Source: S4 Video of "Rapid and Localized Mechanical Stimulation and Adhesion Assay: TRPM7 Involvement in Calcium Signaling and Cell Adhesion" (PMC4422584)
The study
The authors build a device that briefly vibrates the soft gel beside a single cultured human umbilical vein endothelial cell (HUVEC), and measure calcium signalling under different substrate adhesion conditions or after siRNA against the ion channel TRPM7.

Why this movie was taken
It is the example for the "High Fn" condition, the regular substrate: polyacrylamide gel (about 20 kPa) activated with Sulfo-SANPAH and coated with the normal amount of fibronectin. The cell expresses a Cameleon FRET calcium biosensor (ECFP/YPet). Colour represents the YPet/ECFP emission ratio, which is directly related to intracellular calcium; no colour scale is printed. Single panel, 40x objective. Images were generally taken every 30 s before stimulation and as often as every 5 s afterwards; imaging was paused while a glass probe (tip about 35 µm) was placed about 6 µm from the cell edge, and resumed once vibration was triggered and the probe lifted. The probe position and stimulation frame are not marked, and no clock is printed. 21 frames. Scale bar 25 µm.

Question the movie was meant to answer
Does the calcium biosensor ratio change in the cell after mechanical stimulation of the gel, and if so, when and where?

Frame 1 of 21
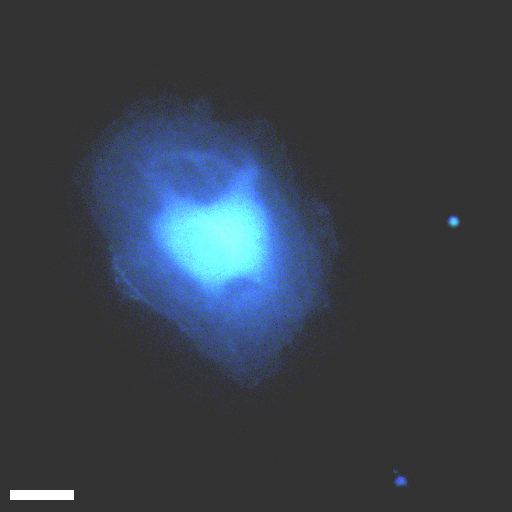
This single endothelial cell is gripping its soft gel through integrins bound to fibronectin, and it has spread to roughly 100 µm across, with a thin periphery around a thick centre. In HUVECs generally, cytosolic calcium is held near 100 nM, thousands of times below the level outside, by pumps that export it or load it into the ER. Opening plasma-membrane channels or ER IP3 receptors can therefore raise it within seconds. Cameleon reports this because calcium-bound calmodulin folds onto its peptide partner, bringing ECFP closer to YPet and raising the YPet/ECFP ratio.

The experiment asks whether a brief shake of the gel, passed through adhesions and the cytoskeleton, opens such a route; TRPM7 is a candidate channel.

The cell is probably at rest: the thin cytoplasm reads a similar ratio on all sides, with no edge hotspot or wave front. The intense centre probably reflects more sensor in the light path where the cell is thick, so I would not read it as a calcium store or a local rise. The dimmer oval indenting it may be a nucleus or large vacuole holding little sensor. With no scale or earlier frame, only later changes can confirm that this is baseline.

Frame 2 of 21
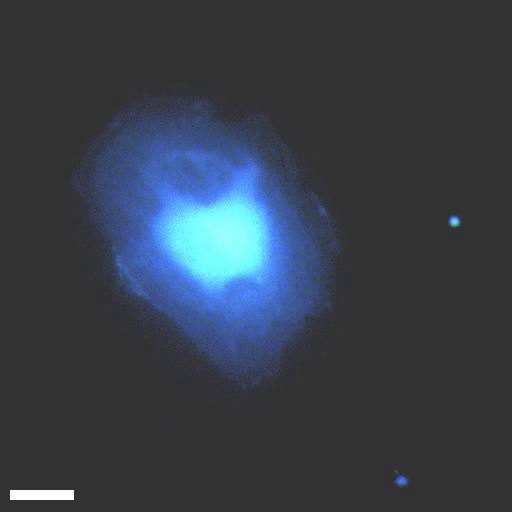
The cell's calcium does not visibly change over this interval. The thin cytoplasm keeps a similar ratio hue on every side, and the thick centre keeps its extent and hue, which supports the resting reading. If both frames precede stimulation, they are about 30 s apart. Pumps and leaks are then probably in balance, because an IP3-driven release or a large channel opening would usually show within that time. A brief, small or very local calcium flicker could still be missed.

The margin looks slightly crisper, with a thin fold on one flank and small spots on the opposite edge standing out more. These may be membrane ruffles, where actin lifts the edge and stacks more sensor in the light path, but a small focus shift would look much the same. Their hue matches the neighbouring cytoplasm, so they give no sign of local calcium entry. The cell keeps its spread outline, so its adhesions are holding.

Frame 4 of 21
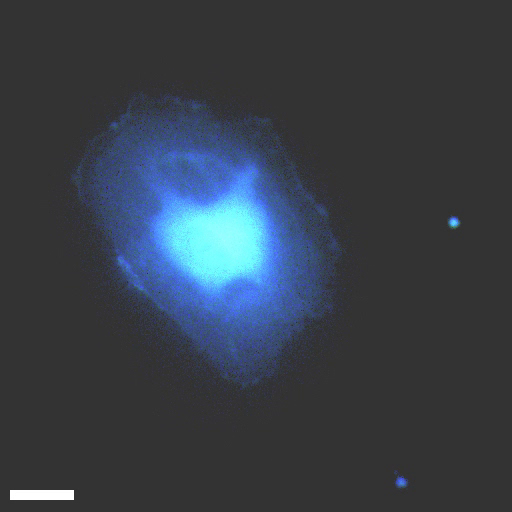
The cell still holds its calcium steady: neither the thin cytoplasm nor the thick centre shows a sustained ratio change, and no front spreads in from any side. Four successive frames at about the same level make the resting reading stronger. They probably all precede the vibration, although a stimulus that produced no response would look the same. The slightly fainter, grainier periphery in this frame shows no clear hue shift, so I would not call it a calcium fall.

The margin is more active than the interior. The fold on one flank persists but becomes more compact, while a short streak appears at another edge and then gives way to a small spot. Such local remodelling favours actin-driven ruffling over focus alone, though focus may contribute to the sharper rim now seen around much of the cell. In other cells, Rac and Arp2/3 drive such ruffles, and here they proceed without any visible calcium rise. The outline barely moves, so the fibronectin adhesions probably still hold.

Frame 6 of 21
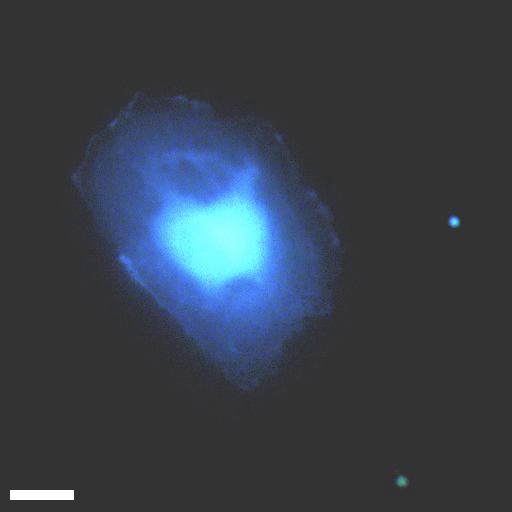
The cell is still holding its cytosolic calcium near its starting level. Ratio hue stays the same from the thin margin to the thick centre, with no hotspot or spreading front. The interior looks slightly brighter and smoother than before, but without a hue shift this fits a change in signal strength or focus better than calcium entry. Influx and removal therefore still appear balanced, and nothing yet marks a response to the vibration.

The margin keeps remodelling. The single spot on one flank gives way to a short streak and then a row of small spots, while the fold on the opposite flank persists. This turnover, at an almost fixed outline, fits ruffles forming and collapsing over adhesions that hold. It also suggests that routine edge activity does not itself produce a calcium rise large enough to see here.

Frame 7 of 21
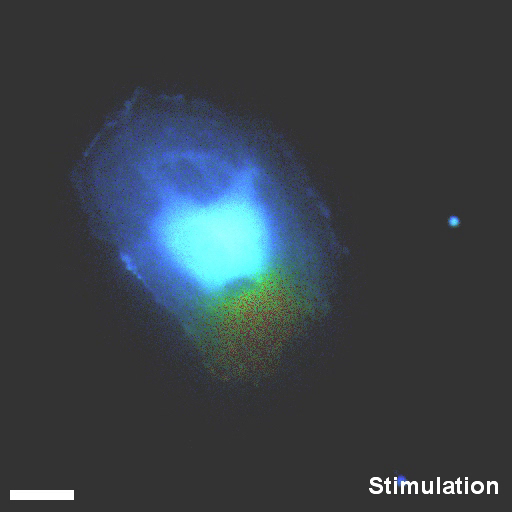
The cell now responds to the vibration: calcium rises sharply in one tapered end, in the frame labelled "Stimulation". The sensor ratio is highest across roughly 40 µm of that lobe and grades down toward the thick centre and flanks, while the opposite end stays at its earlier level. That confirms frames 1–6 as the resting baseline.

The gradient suggests calcium begins rising in this lobe, probably the side nearest the probe, though the probe is not visible. Gel strain may pull on fibronectin-bound integrins and open membrane channels there, with TRPM7 a candidate. Earlier work with such a device found that EGTA abolished the response in most HUVECs, while emptying the ER left mainly local ones (PMC3203865), so entry is the likelier trigger here, although this frame cannot exclude ER release.

The lobe also changes shape: its pointed tip is now blunt, broader and about 2–3 µm shorter. Gel displacement, lost adhesion or a fast contraction could each do this. The whole lobe is dimmer, which may be ECFP losing light to YPet as calcium binds, so dimming alone does not mean sensor escaped. Near the fold on one flank, a thin ledge of membrane starts to show. The very bright centre could mask a modest rise.

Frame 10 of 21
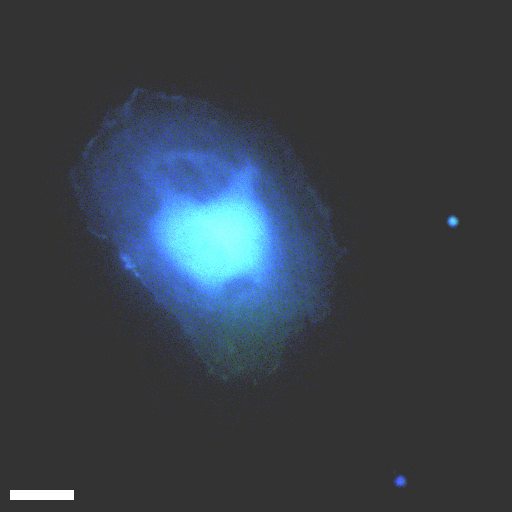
The cell is ending its calcium response: the source has probably closed or weakened, and removal now outpaces entry or release. The high ratio first spreads sideways from the stimulated lobe into the neighbouring flanks, where it peaks one frame later than in the lobe, then falls across the whole region, leaving a weak elevation that is strongest near the lobe's tip. The opposite end never visibly rises. If frames are 5 s apart, most of the decay takes about 10–15 s.

A signal that broadens as its peak falls fits a brief local source followed by diffusion, buffering and pumping. A self-sustaining IP3-receptor wave would more likely have crossed the cell at full height, though local ER release could still contribute. SERCA and plasma-membrane pumps probably do the clearing. The tip may recover last because entry lingers there, or because it lies farther from the ER-rich centre.

Frame 7 was therefore probably near the lobe's peak, not early in a cell-wide rise. The lobe's tip stays blunt while its brightness starts to return, so lasting membrane rupture with loss of sensor is unlikely, but a small, quickly resealed tear remains possible. On the flank beside the fold, the thin ledge sharpens into a small lamella, so the far side keeps extending without any visible calcium rise.

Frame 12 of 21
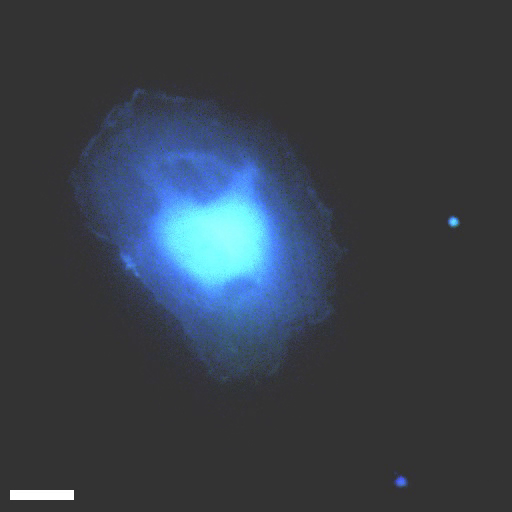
The cell keeps clearing calcium from its stimulated lobe. The weak ratio elevation left there fades through both successive frames, and what remains grades from almost nothing at the lobe's base to its strongest near the tip, while the opposite end stays at its resting level. This tail falls more gently than the drop before it, as expected when pumps work on a shrinking excess and buffers give back bound calcium. Slow unbinding from the sensor or a little lingering entry could also stretch it. The gradient supports the view that the tip recovers last, either because it is nearest a lingering source or because it is thin and far from the ER-rich centre.

No second rise or regenerative wave appears in these frames, so whatever the vibration opened has probably stayed mostly shut. Sustained store-operated entry, if present, is too small to see.

The lobe's tip stays blunt and does not shorten further, and the fold on one flank persists beside the new lamella. The shoulder beside the lobe now shows a crisper edge, possibly a new ruffle, though a focus shift could do the same.

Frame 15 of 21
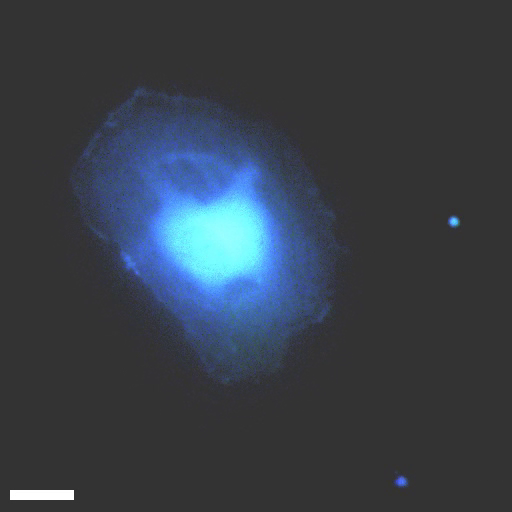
The cell's calcium recovery has slowed almost to a plateau. A faint ratio elevation remains in the stimulated lobe, strongest in its outer half toward the tip, and hardly changes over these three frames, while the opposite end stays at rest. Near baseline, pumps such as PMCA and SERCA work more slowly because little calcium is bound to them, so a small leak left by the vibration could hold the lobe slightly above rest. Slow release from buffers or mitochondria is another possibility. The difference is small in any one spot but consistent across the lobe, so it is probably real residual calcium. Its cause stays open, and the plateau alone does not prove sustained entry. There is no second spike or wave here.

At the shoulder beside the lobe, the crisp edge gathers into a short, compact fold, which supports a ruffle more than a focus shift. The older flank fold and the blunted lobe tip persist, so the cell stays spread and attached.

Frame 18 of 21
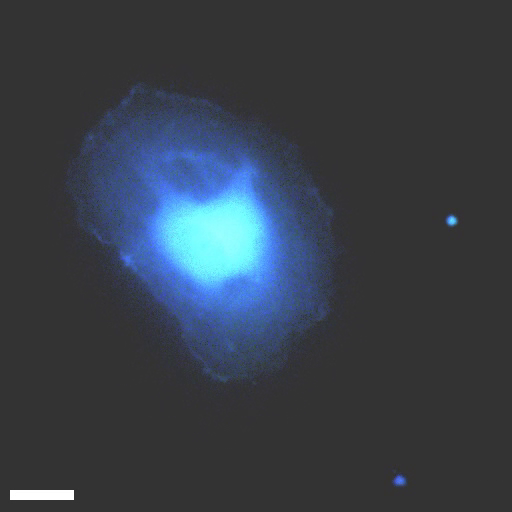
The cell's stimulated lobe gives a small, brief calcium rebound and then nearly returns to rest. In frame 16 the faint elevation strengthens across the lobe and spreads toward the shoulder, roughly doubling the area that reads above baseline, while the opposite end does not change. One frame later it is back at the earlier plateau, and by frame 18 only a trace remains toward the tip.

Because the rebound stays in the same lobe and is far weaker than the first pulse, it may be a short reopening of membrane channels, store-operated entry or a small local ER release. It did not regenerate or travel. A single frame cannot separate these, and an uneven frame interval would hide its true length. The later fall argues against a lasting membrane leak and fits PMCA and SERCA clearing the remainder as buffers, or perhaps mitochondria, gave calcium back.

The lobe's blunted tip gains a crisper rim, and the shoulder fold loosens while the older flank fold persists. Edge remodelling therefore continues while calcium settles, and the cell remains spread.

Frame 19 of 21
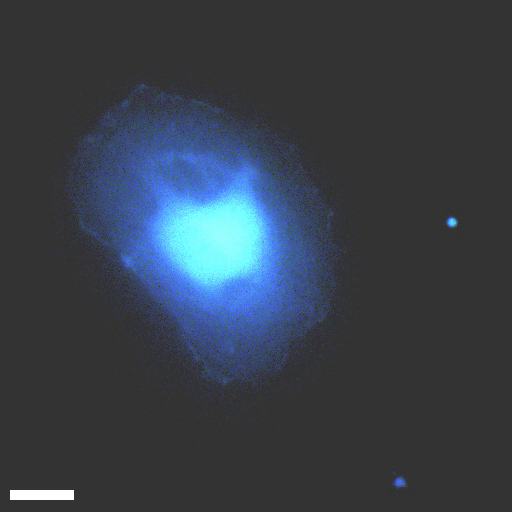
The cell is now at resting calcium throughout: the last trace in the stimulated lobe has gone and its sensor ratio matches the opposite end, with no new rise, hotspot or wave. The lobe also regains about the brightness it had before the vibration, as expected if ECFP is released from quenching when calcium leaves the sensor. This supports the view that the source has shut. The whole image is grainier in this frame, but the signal is not weaker, so the grain says nothing about calcium. After one large pulse and one small local rebound, no repeating oscillation, which IP3 receptors can sustain in endothelial cells given agonists such as histamine, has appeared so far.

The shrinking flank fold persists in place, while the thin rim at the lobe's tip looks more broken, which could be ruffle turnover or just the noisier image. The tip stays blunt and the cell stays spread, so most fibronectin adhesions probably still hold, with no delayed contraction visible after the pulse.

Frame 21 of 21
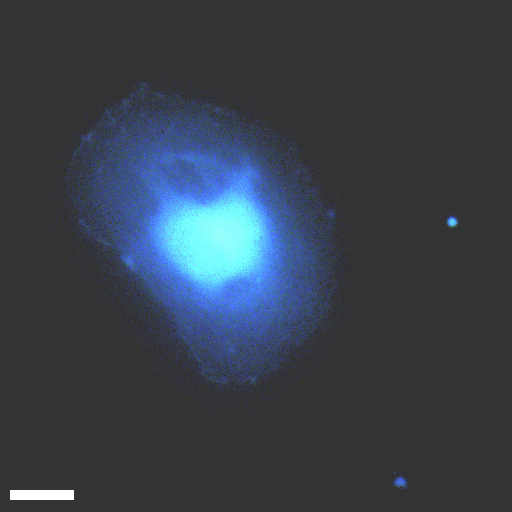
The cell ends the movie at resting calcium, with the stimulated lobe matching the opposite end in sensor ratio and no further rise or wave over the last two frames. Its full response was therefore one large local pulse with a slow tail and one small rebound, all in the same lobe, so the source probably shut and pumps restored the balance.

The margin keeps turning over at rest. The lobe's broken rim becomes smoother with a small spot at one corner, the shoulder fold fades, and spots sharpen on the edge of the opposite end and on one side flank. This fits ruffle turnover, with some focus shift possible. The lobe's tip is still blunter than before the vibration, while the lamella beside the shrunken flank fold and the opposite margin have advanced a few micrometres, so the cell remains spread and most adhesions probably still hold.

The local, non-regenerative response fits strain-gated entry near the probe, but this cell alone cannot separate TRPM7 from other channels, local ER release or a resealed tear. Comparing weaker adhesion, TRPM7 siRNA and calcium-free medium across many cells would help.

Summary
This endothelial cell keeps cytosolic calcium low by exporting it or storing it in the ER, so briefly opening a calcium route should produce a steep rise that pumps then clear. In frames 1–6 (about 2.5 min if 30 s apart), the Cameleon ratio stayed steady while the margin ruffled. In frame 7, the first labelled "Stimulation", calcium rose across about 40 µm of one tapered lobe. It spread into the neighbouring flanks in frame 8, and most of the rise was gone by frame 10, about 10–15 s after frame 7 at 5 s spacing. A weak tail, strongest near the lobe's tip, levelled off in frames 13–15, rebounded slightly in frame 16, and was gone by frame 19. The opposite end never visibly rose.

A brief local source, then diffusion, buffering and pumping, probably explains this. Strain through fibronectin-bound integrins may have opened channels, but ER release or a resealed tear remains possible. In earlier work with a similar device, EGTA abolished the response in most HUVECs, and thapsigargin or a PLC inhibitor left mainly local responses (PMC3203865). A local pulse like this one therefore fits entry with little IP3-driven amplification. The cell stayed attached, although the lobe's tip was already blunted in frame 7.

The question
Yes. The ratio rises at frame 7, in one lobe, after a flat baseline in frames 1–6. It spreads only into adjacent flanks in frames 8–9, fades with a small local rebound at frame 16, and is at rest in frames 19–21. The movie answers whether and where clearly for this cell. It answers when only partly: onset falls between frames 6 and 7, imaging was paused for probe placement, and there is no clock, so latency and true peak are unknown. That the lobe faced the probe is an inference. The bright centre could hide a modest rise. Among the companion examples, the cell without fibronectin shows almost no rise, while the low-fibronectin, non-targeting siRNA and TRPM7 siRNA cells each show a local rise. Single cells cannot show how typical this is, or that TRPM7 or fibronectin adhesion is responsible.

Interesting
1. The stimulated lobe was pointed in frame 6 but blunter, broader and about 2–3 µm shorter in frame 7, and it stayed blunt. On the far flank a thin lamella appeared beside the fold at the same time, and the opposite margin advanced 2–3 µm over the movie, starting before the vibration. Direct gel or probe displacement, adhesion loss or local calcium-driven contraction could blunt the tip. I am fairly sure of the blunting and unsure of its cause. Test: image paxillin and gel beads, with BAPTA or the myosin-kinase inhibitor ML-7.

2. Calcium stayed in one part of the cell, whereas most HUVECs in the earlier study responded throughout (PMC3203865). Entry may have been too small to recruit IP3 receptors, or pumps and mitochondria may have stopped its spread. The confinement is clear, the mechanism is not. Test: calcium-free medium, IP3-receptor block and stronger vibration.

3. A slow tail and a one-frame rebound followed the fast drop. Buffer or mitochondrial release, residual or store-operated entry, or slow sensor unbinding could cause the tail, but unbinding would not explain the rebound. I am fairly sure of both as ratio changes in the lobe, and unsure of their cause. Test: a faster dye at fixed intervals, with store-operated channel block, mitochondrial-uniporter or PMCA inhibition.

